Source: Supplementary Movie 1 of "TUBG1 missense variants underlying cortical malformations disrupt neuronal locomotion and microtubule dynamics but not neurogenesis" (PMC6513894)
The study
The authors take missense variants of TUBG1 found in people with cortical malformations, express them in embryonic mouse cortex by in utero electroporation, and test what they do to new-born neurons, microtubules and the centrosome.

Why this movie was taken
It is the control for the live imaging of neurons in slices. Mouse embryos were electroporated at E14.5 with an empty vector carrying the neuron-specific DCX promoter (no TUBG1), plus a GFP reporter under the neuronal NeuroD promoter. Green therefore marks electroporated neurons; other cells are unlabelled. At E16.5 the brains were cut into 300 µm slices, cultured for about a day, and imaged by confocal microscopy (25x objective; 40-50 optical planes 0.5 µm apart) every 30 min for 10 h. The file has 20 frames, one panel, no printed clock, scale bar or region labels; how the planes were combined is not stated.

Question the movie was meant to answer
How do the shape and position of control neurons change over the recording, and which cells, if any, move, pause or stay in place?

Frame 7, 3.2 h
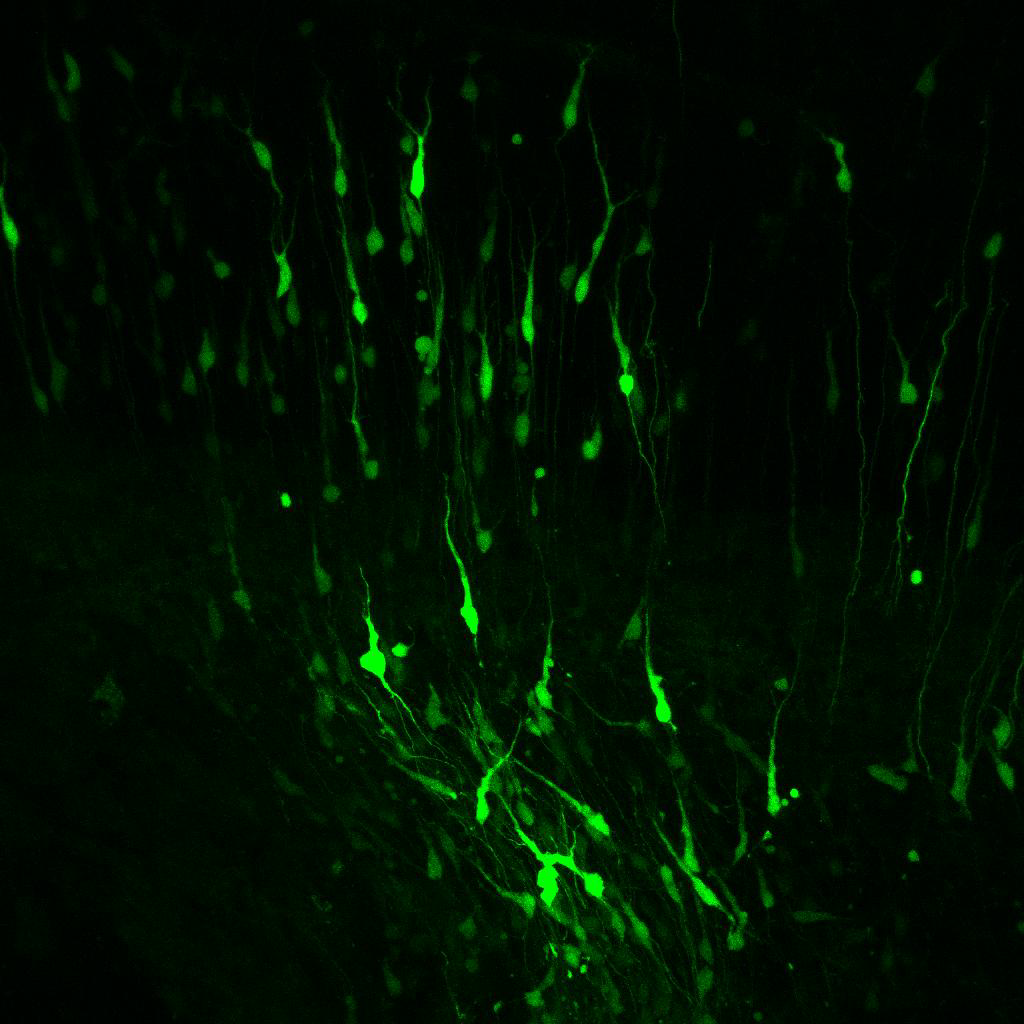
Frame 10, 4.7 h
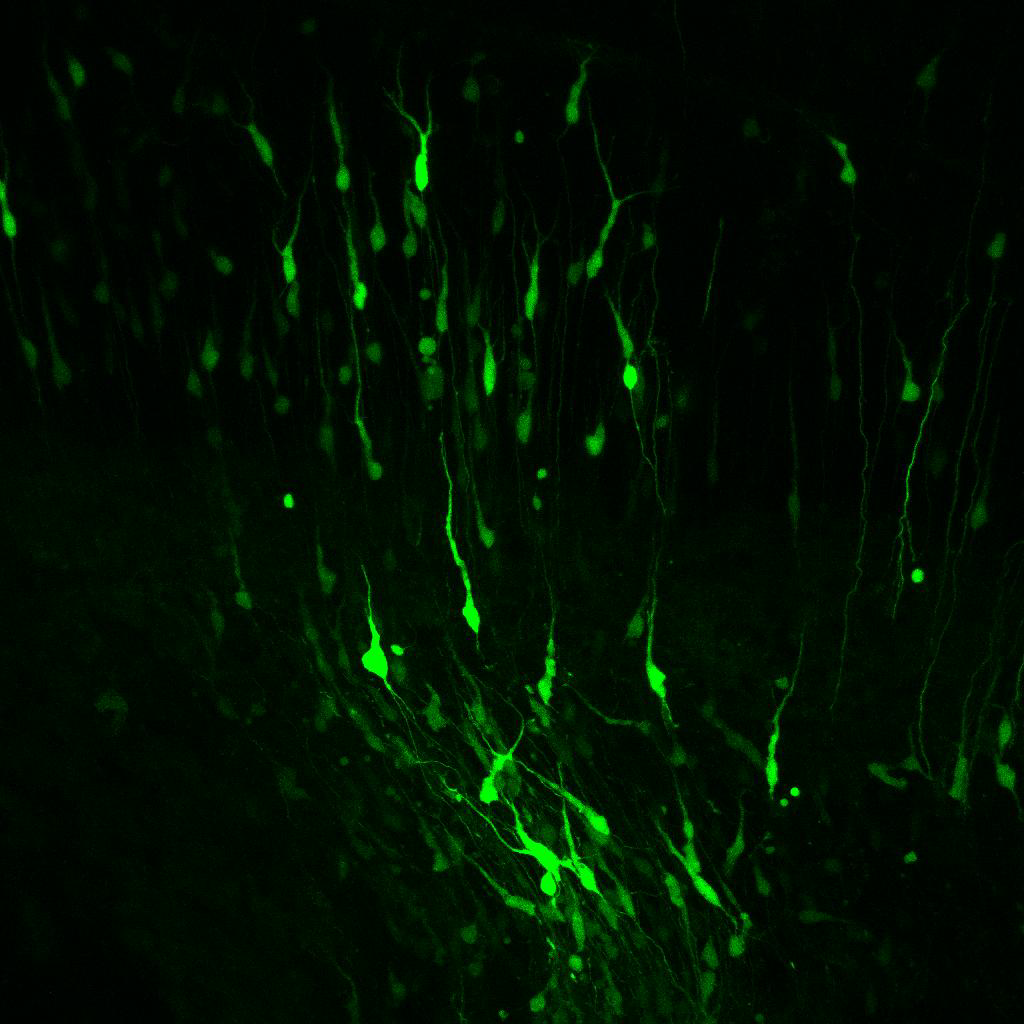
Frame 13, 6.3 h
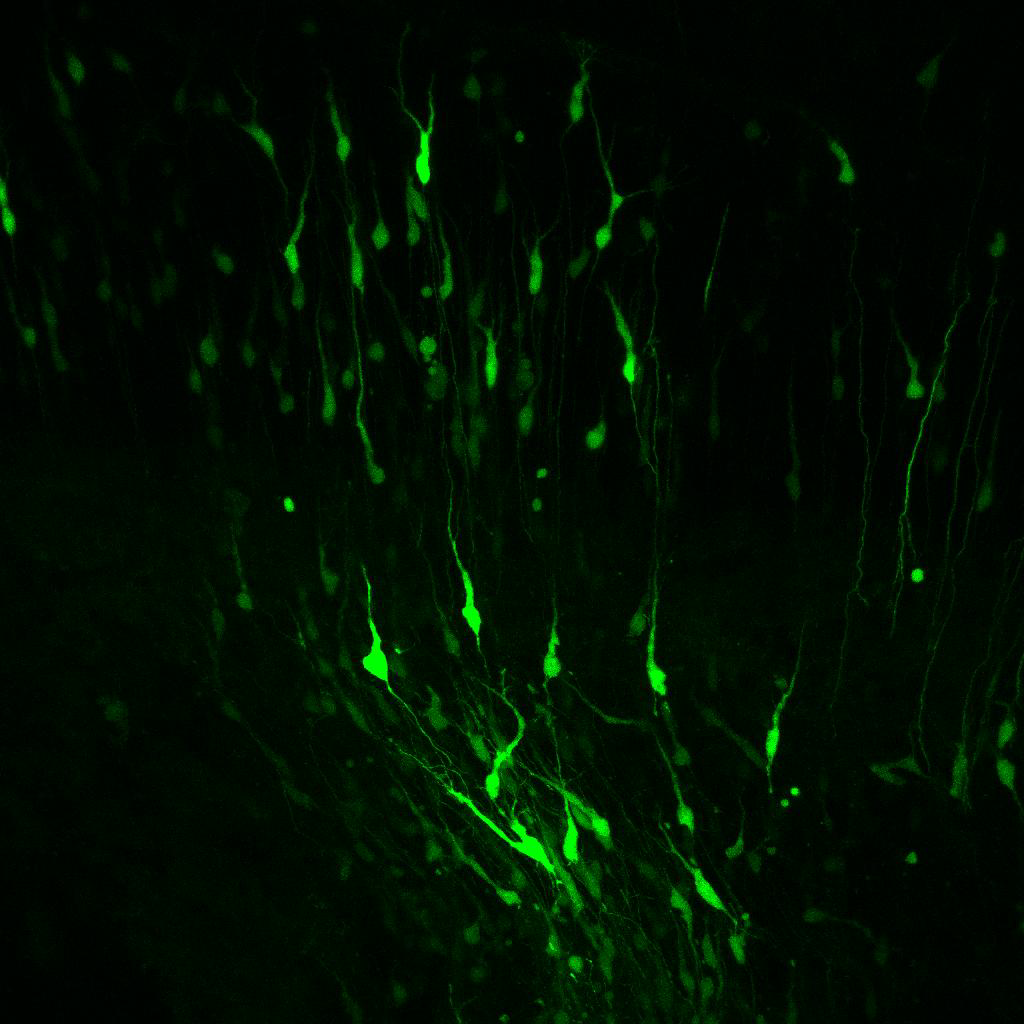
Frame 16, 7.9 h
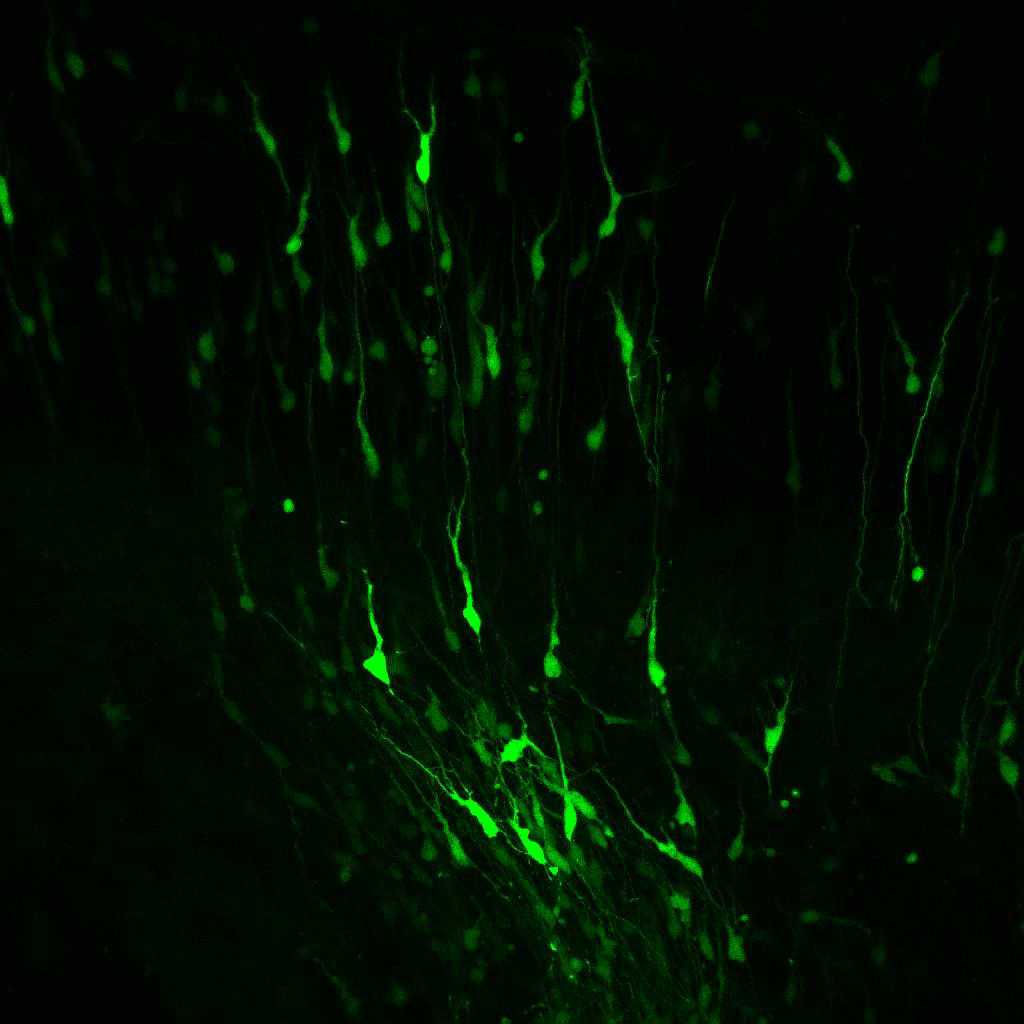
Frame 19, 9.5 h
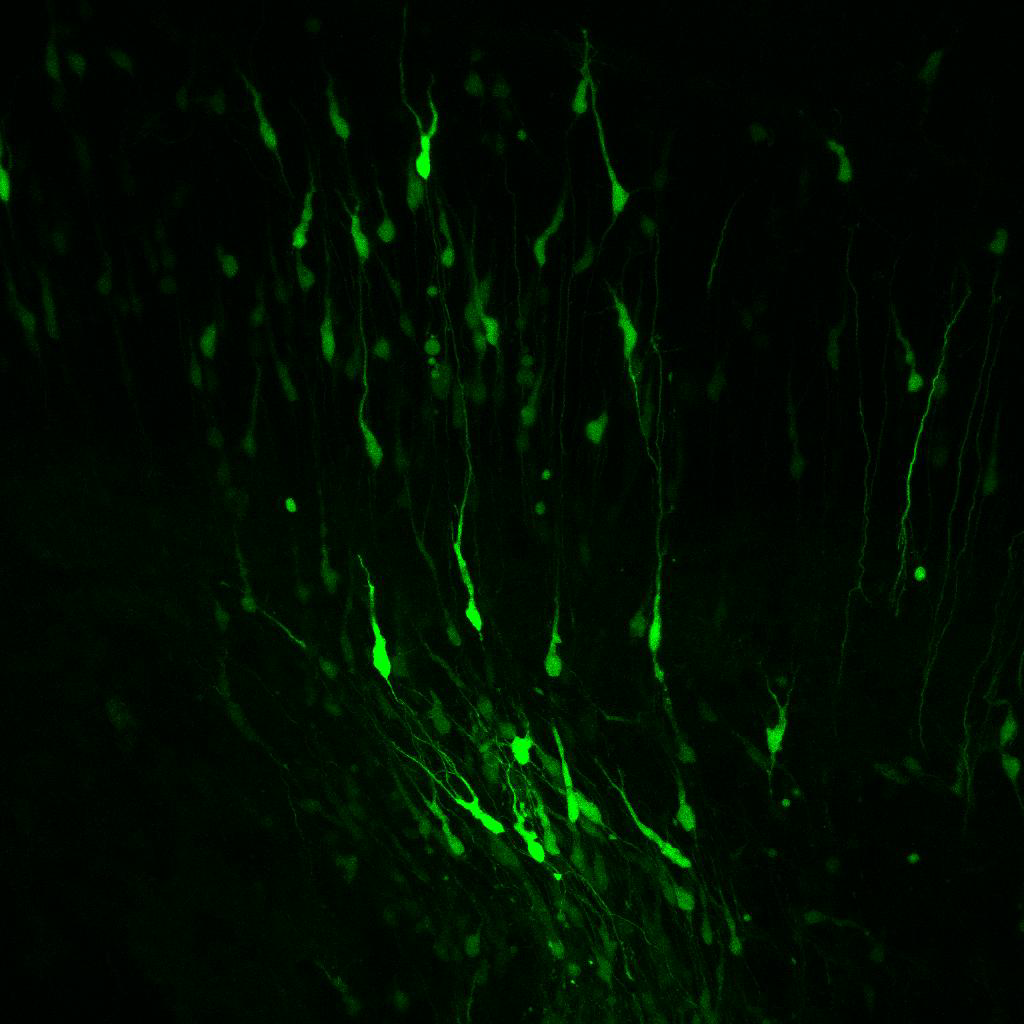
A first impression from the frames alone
Soma travels to its earlier branch and crossing point, then becomes multipolar there. Seen: from about 2.1 to 4.7 h the thick process of this neuron branches where it crosses or meets a neighbour's leading process. The soma moves in, and by 7.4 h it sits almost exactly at that point. It then loses the curved process, sprouts several thin ones and stays until 10.0 h. The forked cortical-plate neuron also brings its soma to a fixed branch point. Inference: a branch or contact point may be an adhesive or cytoskeletal station where polarity is renegotiated, so the multipolar-to-bipolar transition may be reversible after a translocation. Overlap in the projection limits confidence.

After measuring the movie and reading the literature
Neuron body reaches its branch, then sprouts processes
In one of five young neurons followed in this movie, the cell body moved up to a branch in its own front process, then slowed and rounded up with several processes; the other four kept their simple shape, so a special role for the branch was not shown.

The tests that the idea most needs could not be run or came out against it. Contact in depth, the centrosome and radial glia are not available in this merged, clipped, single-label movie. Speed within 10 um of the branch was not lower than farther away in either cell tested. Five cells chosen by eye are too few for a population test.

What is seen is real in part. In one deep neuron, followed through all 20 frames, the leading process has a junction stationary to about 1.6 um, and the soma closes from 34 to 2.5 um from it by frame 15. The body then rounds (aspect ratio 4-5 to 1.2-1.6), its net speed falls from 6.2 to 2.3 um/h and several processes surround it. Two details of the first reading need correcting: the soma goes on to 9.3 um beyond the junction, and the curved process thins while an upper process persists.

This full sequence occurs in 1 of 5 cells followed. The forked cortical-plate neuron reaches its fork and slows but drops the side branch and stays polarised. One neuron passes its fork while bipolar, one slows about 13 um short of its fork, and one passes a crossing and stays spindle-shaped. In four other movies, none of the few cells inspected repeats the sequence; a Tyr92Cys neuron sprouts without a visible journey to a branch.

The evidence in favour is that both cells that arrived are slow afterwards, with circular-shift fractions of 0.11 and 0.05, on four and two steps in windows chosen after seeing the data. Against it, the deep cell was equally slow at 34 um from the junction and had already swapped its leading process in frames 1-4. Its later rounding therefore looks like more of the same remodelling (inference). The cause is untested.

The source paper already plots bipolar neurons turning multipolar, roughly a fifth in control and WT slices (Figs. 3f, 5k), but the passages and figures seen do not mention branch points. The nearest paper opened reports nuclear arrest at leading-process branches near the marginal zone (PMC5440592). What is left as new is one deep-zone cell. I judge it a new example of known behaviour, with about a 6% chance that the branch mattered as proposed.

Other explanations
1. Branch as a mechanical or adhesive stop that resets polarity: about 10%. For: A and CP slow after arrival; nuclear arrest at thin leading-process branches is described near the marginal zone. Against: L passes its fork, T slows 13 um short, CP keeps its polarity, A goes 9.3 um beyond the first junction, and both A and CP also slow away from it.

2. Contact with the neighbour's process as trigger: about 5%. For: the neighbour's process meets A's junction in projection, f5-13. Against: D passes a crossing and stays spindle-shaped. Untestable in a clipped projection.

3. The late round body is a different neuron: about 2%. For: crowding, clipping. Against: it is followed in every frame with bright area 281-499 px.

4. Stress or phototoxic rounding: about 3%. For: image mean falls from 18 to 13. Against: neighbours keep migrating and A keeps fine processes.

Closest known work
PMC5440592 (opened), nearest: review of Reelin and cofilin. Says real-time microscopy showed nuclear translocation ending as soon as the nucleus reached the thin branches of the leading process, citing Chai 2015 and O'Dell 2015 (neither opened). Same: soma ends its advance at leading-process branches. Differs: marginal zone, end of migration, apical tuft. Left as new: one deep-zone cell that becomes multi-process after reaching a branch, cause untested.

PMC4231986 (opened): multipolar migration review. Same: process extension and retraction, erratic movement. Differs: no branch station in the passages read.

PMC7642122 (opened): interneurons. Same: side branches; cell body moves into a swelling, then pauses. Differs: cell type; no multipolar reset in the passages read.

PMC6513894 (source, opened): plots the transition without branches.

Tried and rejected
- Slower near the branch: came out against (both cells faster within 10 um than farther away). Slower after arrival: borderline, post hoc, few steps.
- Global phase correlation for drift: rejected, it disagreed with steady debris. First debris seeds were misplaced and redone; d3 lost after f16.
- Ring peaks as proof of multipolarity: support only.
- Automatic track of D, f19-20: rejected, it jumped to the neighbour.
- Could not be run: depth-resolved contact (planes merged, clipped); centrosome or radial glia position (not labelled); a population test of stopping positions (five hand-picked cells).

